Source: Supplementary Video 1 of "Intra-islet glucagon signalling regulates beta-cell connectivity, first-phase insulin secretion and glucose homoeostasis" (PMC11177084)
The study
The authors delete the glucagon receptor (Gcgr) selectively in the beta-cells of mice and ask what glucagon signalling inside the pancreatic islet does for beta-cell calcium activity and insulin secretion.

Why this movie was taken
It is the representative control recording, the counterpart of a recording from a receptor-knockout islet (Video 2). The label reads "Control Islet": an isolated mouse islet with intact Gcgr, imaged in vitro in a perifusion chamber at 10 mM glucose. Beta-cells express the calcium sensor GCaMP6f (Ins1Cre-driven; shown in grey, brighter when calcium rises). Imaging was on a spinning disk microscope, 10x objective, 488 nm excitation, acquired at 0.8 Hz according to the methods. There is one panel at the upper left; the rest of the frame is black in the first and last frames. The yellow clock is elapsed time in MM:SS, from 00:00 to 00:51. Scale bar 25 µm. The video was edited for visualisation. The caption covers Videos 1 and 2 together; the label identifies this file as the control.

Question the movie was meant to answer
How does beta-cell calcium behave over time and across the islet cross-section in a control islet at 10 mM glucose?

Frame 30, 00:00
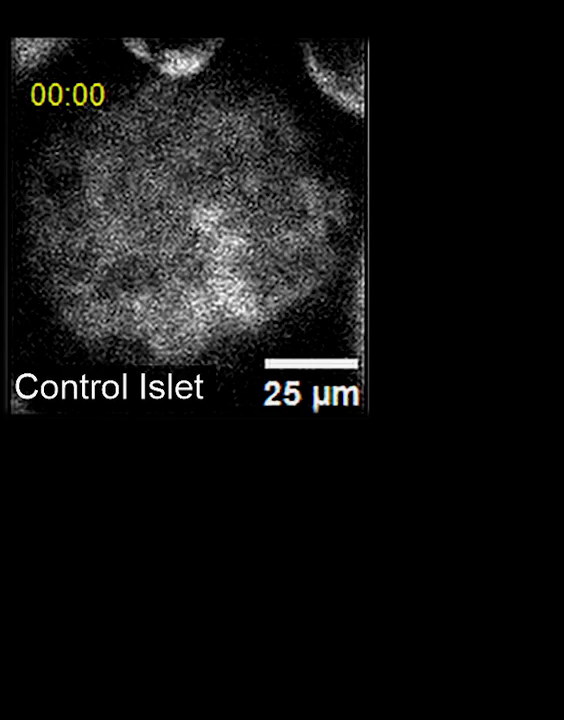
This mouse islet, about 85 µm across, is an electrically coupled community of beta-cells with glucagon-secreting alpha-cells among them, which GCaMP6f does not report because Ins1Cre confines it to beta-cells. In beta-cells generally, glucose metabolism raises ATP/ADP, closes KATP channels and depolarises the membrane. Voltage-gated channels then admit calcium, which triggers insulin exocytosis. Connexin-36 gap junctions spread the depolarisation, so at 10 mM glucose mouse islets usually oscillate, with calcium waves crossing the tissue. Glucagon from alpha-cells can act on beta-cell Gcgr (and GLP-1 receptors) to raise cAMP, which amplifies secretion and may tune these oscillations. With Gcgr intact, this islet gives the reference for the knockout.

At this moment most beta-cells report fairly low, diffuse GCaMP6f signal, while a cluster running from the islet centre to one edge is clearly brighter. The islet is therefore probably between calcium pulses or just entering one, with that cluster leading or lagging its neighbours. A single frame cannot separate this from uneven sensor expression or more cells in focus there; only a change over time can. Parts of neighbouring islets, probably, also glow at the margins, and since they lack gap-junction contact with this one, they need not share its timing.

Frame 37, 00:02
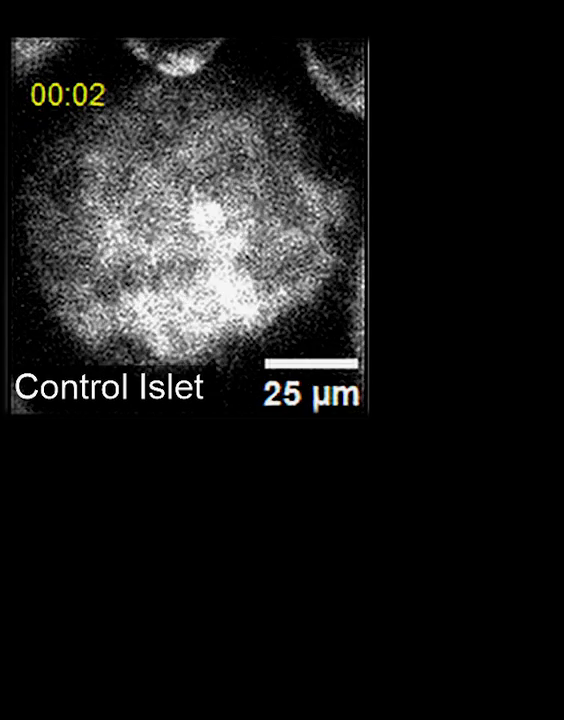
The islet is entering a calcium pulse that starts locally and reaches the whole section within about two seconds. At 00:01 GCaMP6f rises by roughly 10 to 25% in beta-cells along one margin and in the strip leading to the centre, while both flanks and the opposite edge change by about 5% or less. By 00:02 every region is up: by about 60 to 80% over rest at that margin and on the flanks, and by about half at the opposite edge. That pace suits membrane depolarisation opening voltage-gated calcium channels, with a slow metabolic drive probably having brought the cells to threshold.

Comparing each region with its own resting signal largely removes differences in sensor level, so the early gain at the margin favours that region leading, with connexin-36 coupling probably recruiting the rest. The brightest cells already saturate the display, which hides their true size of response. The neighbouring islets barely change, which argues against a global shift in illumination.

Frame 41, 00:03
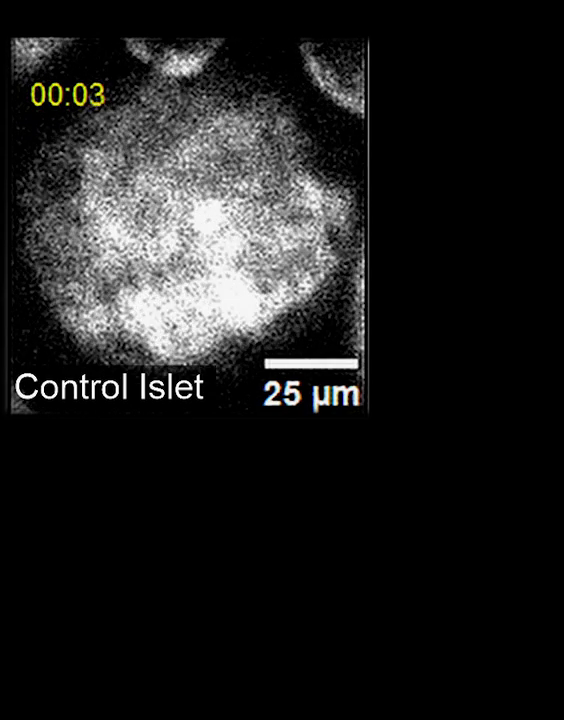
The calcium pulse now involves the whole islet section. GCaMP6f keeps rising in the early cluster, both flanks roughly double their resting signal, and beta-cells at the edge opposite the cluster reach about 80% above theirs. The opposite edge looks weak only because it starts dim. Neighbouring islets gain only a few percent, so scattered light or illumination cannot explain a rise of this size far from the cluster.

This order supports the earlier reading that the margin leads: it gained first, and the far tissue followed within about one sampling step. Depolarising current probably passes through connexin-36 junctions and brings neighbours to the threshold of their own voltage-gated calcium channels. Local patchiness suggests that cells differ in excitability, coupling or sensor level, and dim spots could also be non-beta-cells. GCaMP6f responds within a fraction of a second, so a lag of about a second probably lies in the cells. Sampling every 1.2 seconds leaves the exact path of spread unresolved.

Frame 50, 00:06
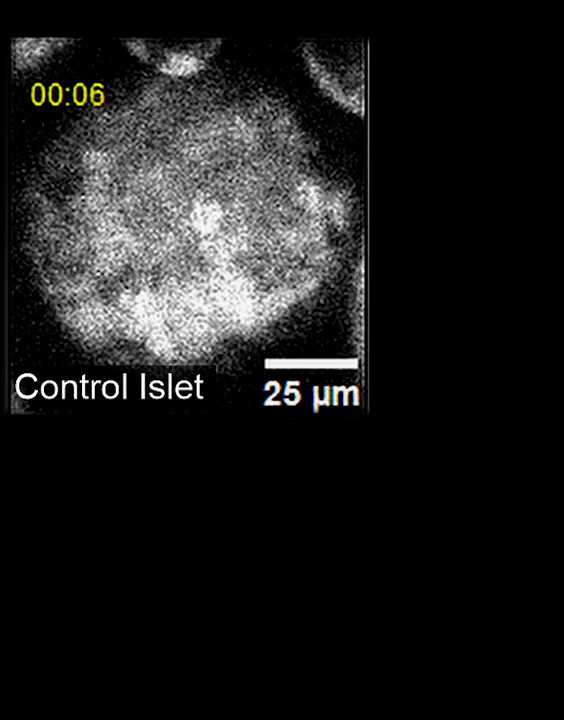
The islet is holding its calcium pulse with a slow sag. GCaMP6f peaks near 00:03, slips by 00:04 and then hardly changes to 00:06, when the section still keeps about three quarters of its rise. Calcium entry is therefore only a little below removal, as expected while a burst of action potentials continues and voltage-gated channels partly inactivate, with SERCA and plasma-membrane pumps working against them. GCaMP6f follows calcium in under a second, so this sustained level reflects the cells. A pulse already lasting about four seconds resembles the fast bursting known in mouse islets (durations of about 2 to 15 s [PMC8021717]), though one pulse does not establish a rhythm.

Beta-cells at the edge opposite the cluster rose with the rest and now hold just as well, so the pulse is shared across the section, as electrical coupling would predict. The saturated cluster sags most visibly, perhaps because its peak was highest or because its channels inactivate sooner.

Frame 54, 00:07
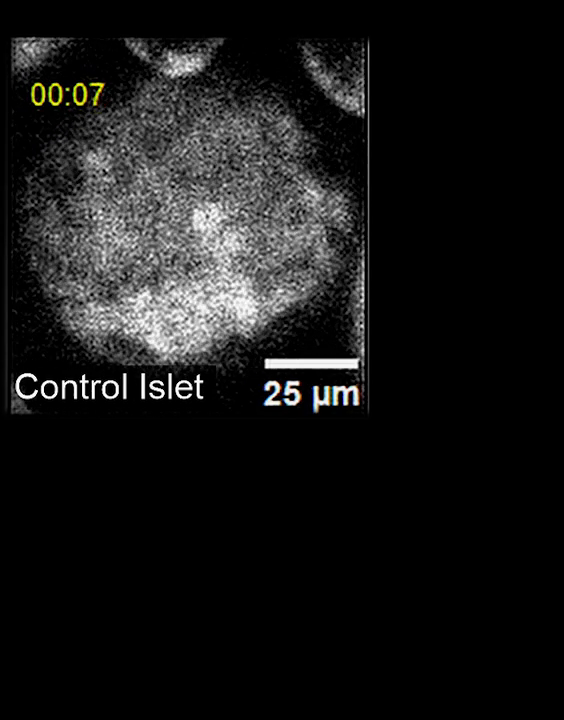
The islet is now ending its first calcium pulse. In a single sampling step from 00:06 to 00:07, GCaMP6f loses over 40% of what remained of its rise, and it does so in the cluster, both flanks and the opposite edge together. Neighbouring islets slip only slightly, so bleaching or dimmer illumination is an unlikely cause. Firing has probably stopped as potassium currents outgrew the inward calcium current, and connexin-36 coupling would let the repolarisation spread quickly, leaving pumps and SERCA to clear the cytosol. At half height the pulse lasted about five seconds.

The cluster stays brighter than its neighbours, much as it was before the pulse. That lasting difference suggests more sensor, better focus or higher resting calcium there. It does not explain the early rise, because the margin also gained first relative to its own resting level. Whether the same cells rise first next time would be a better test.

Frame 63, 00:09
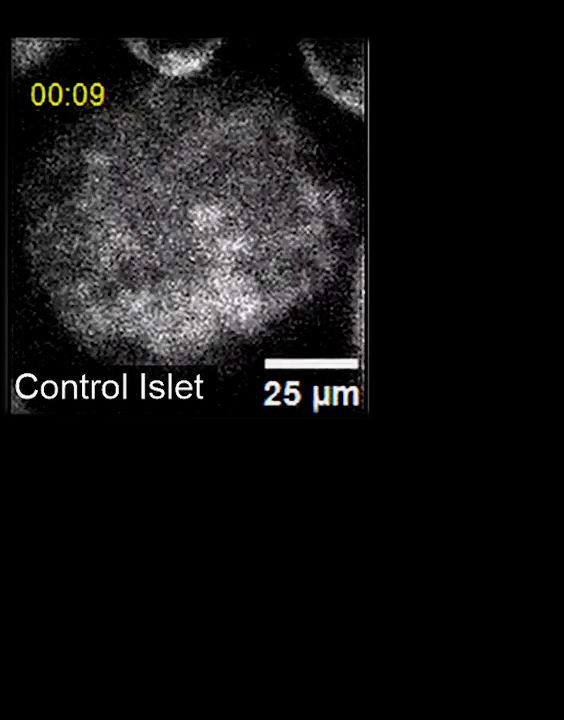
The islet is settling toward the quiet phase between pulses, with calcium removal still exceeding entry about six seconds after the peak. GCaMP6f falls again in both seconds. The beta-cells along the active margin lose the most, while the strip from the centre to that edge dims less and once more stands out as the brightest tissue, much as it did at the start. This supports reading the strip's brightness as a standing difference in sensor, focus or resting calcium, and the margin's as mostly transient calcium.

A decline lasting this long outlasts GCaMP6f's own decay, so calcium entry probably tapers gradually or ER release feeds the cytosol while pumps clear it. If calcium-activated potassium current and KATP channels hold the membranes hyperpolarised, exocytosis should be low too, though insulin is not measured here. Neighbouring islets dim slightly, so a small part of the latest drop may be an imaging effect. No new pulse or delayed wave appears at the opposite edge.

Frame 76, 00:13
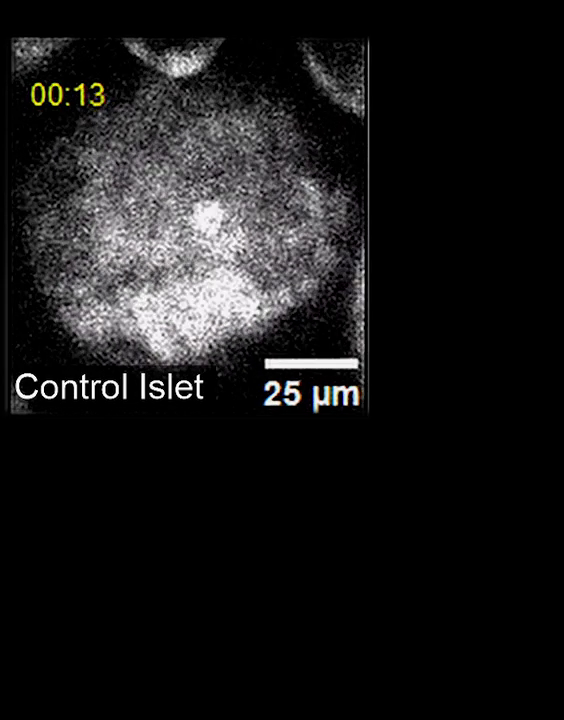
The islet has fired a second calcium pulse, ending a quiet phase in which GCaMP6f kept drifting down until 00:12. Between 00:12 and 00:13 it jumps in the margin cluster, the central cell or cells and the nearer flank, each by about half to 70% over rest. Neighbouring islets stay about level, so the rise belongs to this islet.

Half-rises about 11 seconds apart fit fast bursting, although two pulses are still little proof of a rhythm. The slow fall followed by an abrupt rise suggests that a restraining potassium current wanes as calcium clears, until voltage-gated channels reopen. Metabolic oscillations in mouse islets usually take minutes, so they probably set the background drive rather than this interval.

The whole section responds within this one sampling step, but the opposite edge and the outer flank have gained only about a third over rest. That is consistent with spread from the margin. Because no image caught the very start, this pulse cannot show which cells rose first.

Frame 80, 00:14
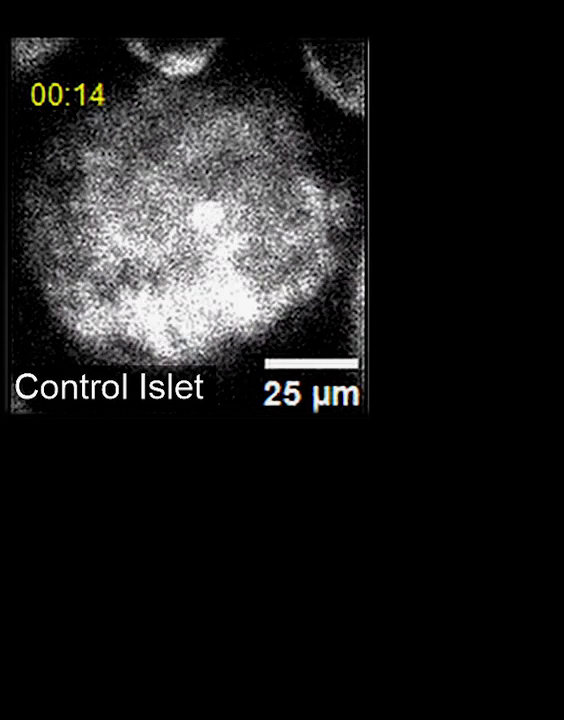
The second calcium pulse is still building, and tissue far from the cluster is catching up. GCaMP6f rises further in the margin cluster and the central cell or cells, and the tissue between them fills in, so calcium entry still exceeds removal. The largest relative gains are now away from the cluster: both flanks reach about twice their resting signal, and beta-cells at the opposite edge and outer flank reach about 70% above theirs. Neighbouring islets change by only a few percent, so the rise belongs to this islet.

The farthest tissue lagged the margin by less than one sampling step, over some 45 µm. Calcium waves in mouse islet slices travel at about 80 µm per second [PMC3554663], which would cross that distance in roughly half a second, so recruitment through connexin-36 coupling is plausible. A nearly shared rise with slower build-up at the edges is still possible, because the cluster saturates the display and hides its true time course.

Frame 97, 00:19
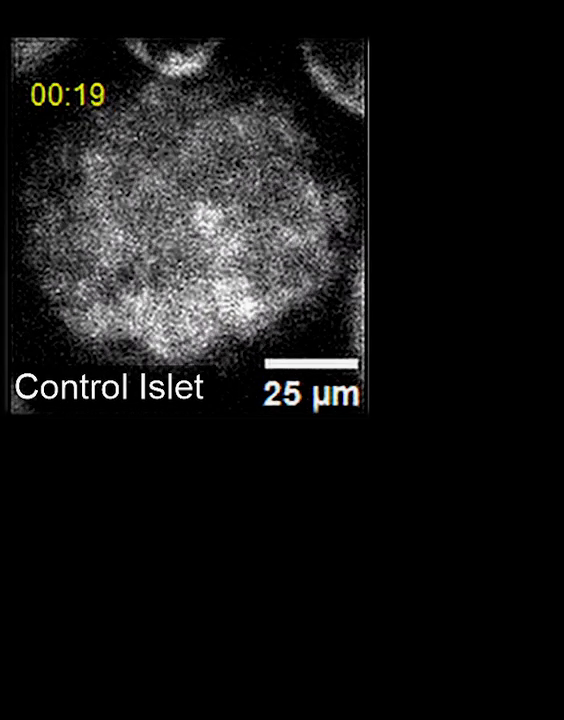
The islet held its second calcium pulse for about three seconds and is now ending it. GCaMP6f stays high from 00:14 to 00:16, dips only slightly by 00:18, then falls steeply by 00:19. Saturation could flatten the cluster's trace, but the unsaturated flanks and opposite edge hold too, so the plateau is probably real. Calcium entry roughly matched removal, as expected during a burst of action potentials. At half height this pulse lasts about six seconds against about five for the first, a difference of less than one sampling step.

The fall reaches the margin cluster, central cell or cells, both flanks and the opposite edge within the same second, while neighbouring islets change far less. Joint termination fits connexin-36 coupling, which lets repolarisation, probably driven by accumulating potassium current, spread quickly. The opposite edge is still creeping up until 00:16, reaching nearly twice its resting signal. It is dim in absolute terms, but its relative response matches much of the section.

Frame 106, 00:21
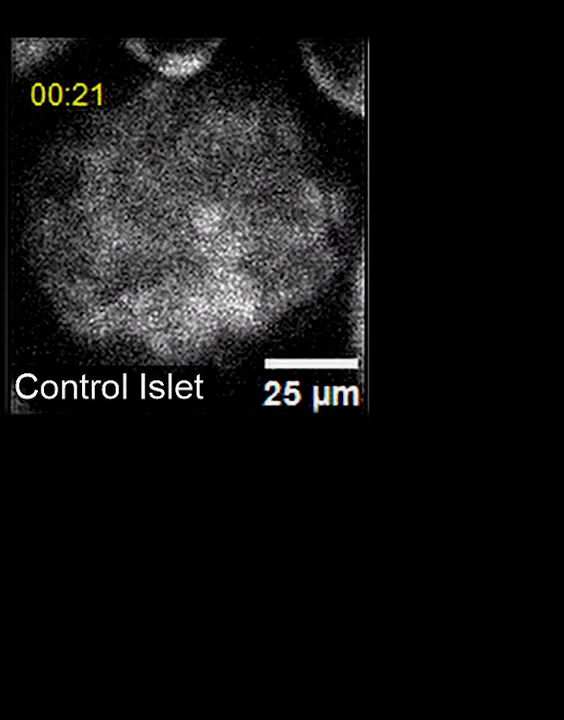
The islet is relaxing from its second pulse, and the decline has slowed. After the steep drop at 00:19, GCaMP6f falls more gently through 00:20 and 00:21, across the margin cluster, the flanks and the tissue between them. Neighbouring islets stay about level, so the fall is mostly calcium. The first pulse also ended with a fast drop and then a slow tail. The fast part probably marks voltage-gated channels closing, and the tail reflects pumps working against calcium leaking back from an ER that SERCA filled during the burst.

The central cell or cells hold their signal to 00:20 while surrounding tissue dims, then fade too. That may be slower local clearance, but one frame of difference is weak evidence. The strip from centre to margin again remains brightest, as expected from a standing difference in sensor, focus or resting calcium. If lingering calcium sustains a potassium current, this longer burst might be followed by a longer pause.

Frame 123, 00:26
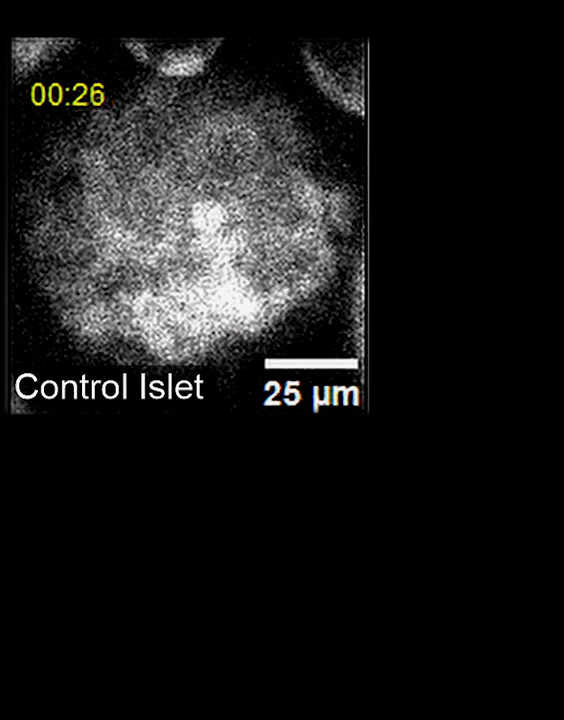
The islet has started its third calcium pulse, again from the same margin. GCaMP6f drifts down until 00:24. At 00:25 it turns up by about 12 to 24% in the margin cluster and the strip to the centre, by about 10% on the flanks, and hardly at all at the opposite edge and outer flank. In quiet phases each step is a decline, so this is a real onset. By 00:26 the rise is steep everywhere, and the opposite edge is up by about 40%. Neighbouring islets stay about level, so voltage-gated calcium entry has probably resumed here.

The half-rises are about 11 and then 13 seconds apart, which makes a fast bursting rhythm more convincing. The pause after the second burst, about 7 seconds at half height, exceeds the earlier one by only about a second, which is within the sampling, so my prediction of a longer pause is not tested.

The early gain at the margin, measured against its own resting level, repeats the order seen in the first pulse and supports a stable starting region that recruits neighbours through connexin-36.

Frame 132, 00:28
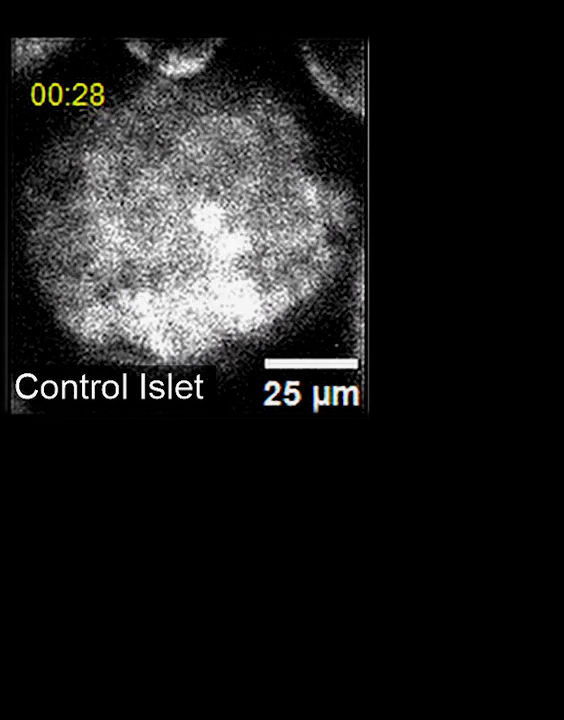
The third calcium pulse is still building in part of the islet and levelling off elsewhere. GCaMP6f climbs on both flanks by 00:27, then roughly holds to 00:28, so calcium entry there about matches removal. Beta-cells between centre and margin, and along the margin, still gain at 00:28, when a second roughly cell-sized spot, about 8 µm wide, saturates beside the central one. Tissue toward the opposite edge and on the outer flank also keeps climbing, to some 80 to 90% above rest, while neighbouring islets stay about level.

The region that rose first therefore also contains cells still climbing after the flanks level off, so starting early and peaking early are separate properties. Connexin-36 coupling can align depolarisation without equalising calcium: channel density, ER uptake and buffering probably set each cell's amplitude and time to peak. Saturation and focus limit that comparison. The pulse has held for about two seconds so far, as both earlier ones did.

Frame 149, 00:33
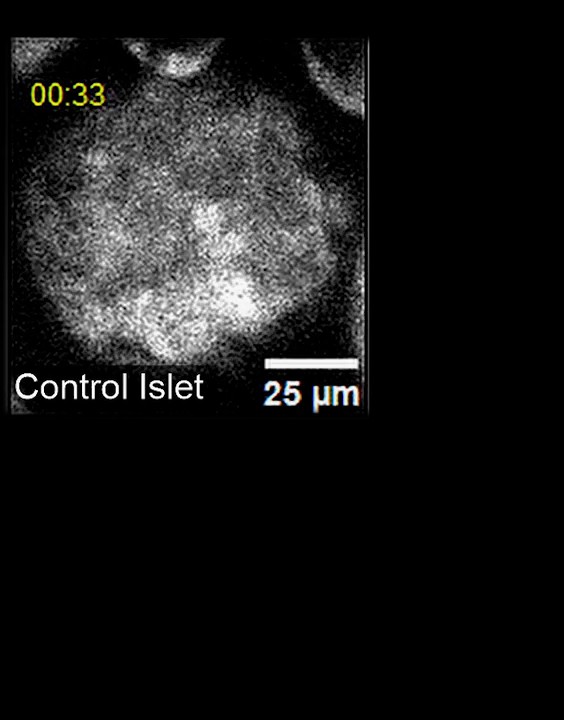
The islet has sustained its third calcium pulse longer than the others and is now ending it. GCaMP6f stays high across the flanks and margin to about 00:31, when the opposite edge and outer flank reach their own peak, roughly five seconds after the rise. It then falls through 00:32 and 00:33. The pulse is still above half height after more than seven seconds, against five to six for the earlier ones. Burst length therefore varies, probably with how quickly potassium current outgrows the inward calcium current.

The cells do not decline together. The spot beside the central one starts dimming by 00:30, while the margin cluster is still strong and the central cell or cells stay near saturation to 00:31, then fade. Shared repolarisation through connexin-36 junctions could end electrical firing broadly, while differing channel density, pumping and ER uptake let calcium fall at each cell's own pace. Saturation may exaggerate the persistence of the brightest cells. This end is more gradual than the second pulse's one-second drop, so my picture of a sharp joint termination does not hold for every burst. The neighbouring islets dim only slightly, so most of the fall is calcium.

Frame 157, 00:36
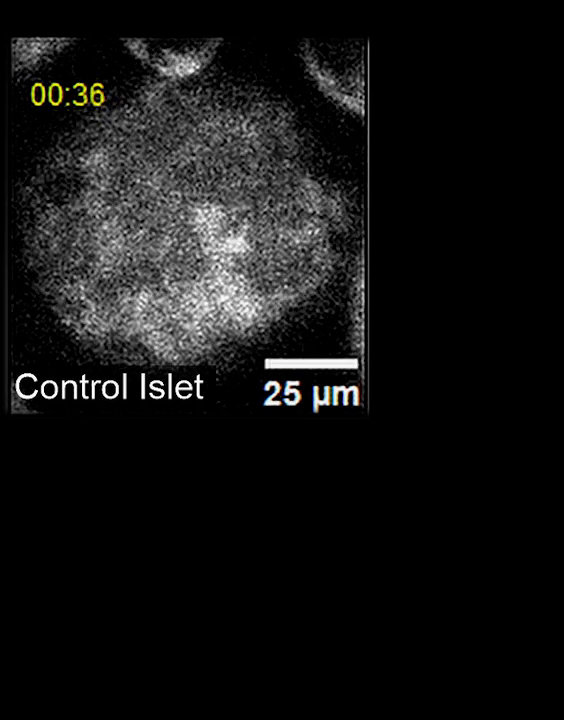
The islet is returning to its quiet phase, with calcium removal still exceeding entry about ten seconds after the third pulse began. The margin cluster, the last region near saturation, loses much of its GCaMP6f signal by 00:34, and the margin and both flanks then fade more gently to 00:36. This third fast-then-slow decline supports the reading that calcium entry shuts down first, leaving pumps and SERCA to clear a tail probably fed by ER leak. The neighbouring islets also dim slightly, so a small part of the later fall may be an imaging effect.

The central cell or cells and the spot beside them lose less than the margin, and that spot looks compact and bright at 00:36. Slow local clearance or a standing sensor difference could explain this; one noisy frame is not a new pulse. If a recovery time of about 6 to 7 seconds sets the rhythm, the next pulse should come near 00:40.

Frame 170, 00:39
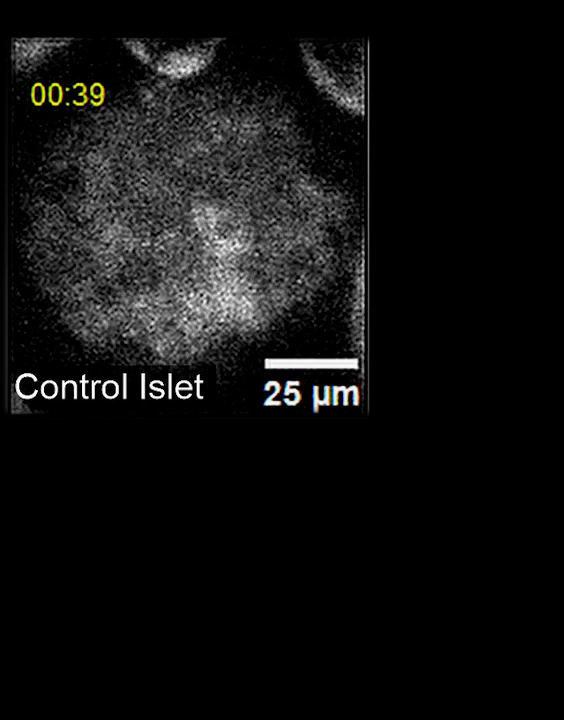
The islet remains in its quiet phase, still slowly clearing calcium six seconds after the third pulse began to collapse. GCaMP6f drifts down in small steps to 00:39 along the margin and in the tissue between centre and flanks. The neighbouring islets stay about level, so most of the decline belongs to this islet. Pumps and SERCA probably continue to outpace a small ER leak while potassium current keeps the membranes below the threshold for firing.

The compact bright spot beside the central cell or cells dims at 00:37 and blends into the centre-to-margin strip by 00:38, with a slight uptick at 00:39 that is no larger than noise. A brief local fluctuation, noise or somewhat slower clearance could each explain it. The strip again outlasts the rest, as after the earlier pulses, which supports a standing difference.

About 14 seconds have passed since the third onset, longer than either earlier interval, with no new rise. A longer burst therefore seems to delay the next one, which fits a recovery that starts when firing stops better than a fixed clock.

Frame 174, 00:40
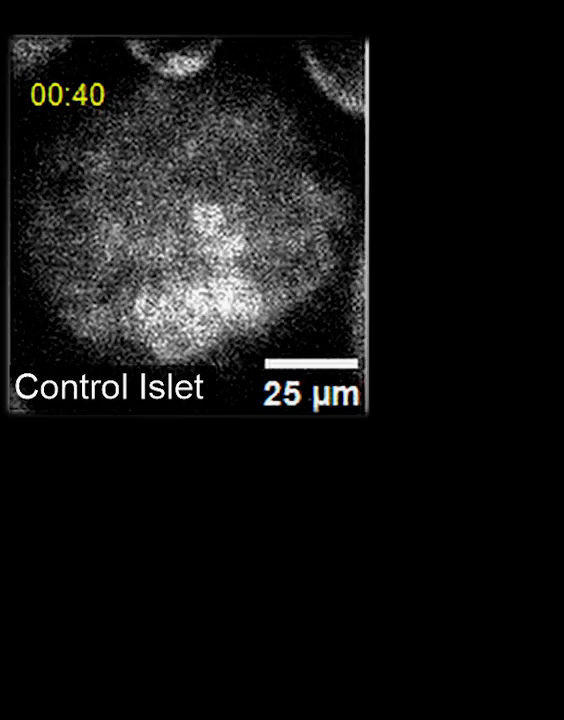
The islet has started its fourth calcium pulse, about 15 seconds after the third began. Within one sampling step GCaMP6f rises by about 30 to 45% in a band of beta-cells spanning roughly 35 µm along the active margin, by a similar amount in the central cell or cells, and somewhat less in the tissue linking them. The flanks gain about 20%, and the opposite edge and outer flank less than 10%. Neighbouring islets do not brighten, so voltage-gated calcium entry has probably resumed in this islet.

The onset came near 00:40, as predicted from a pause of 6 to 7 seconds after firing collapses. Onset intervals have lengthened from about 11 to 13 to 15 seconds while this pause changed by only about a second, so burst length probably sets much of the period, with potassium current waning during each pause.

This image catches the order most clearly. The margin rises first, as at 00:01 and 00:25, and the display is little saturated and each region is judged against its own rest, so a brighter sensor alone cannot explain it. That favours a repeatable, more excitable region that recruits neighbours through connexin-36.

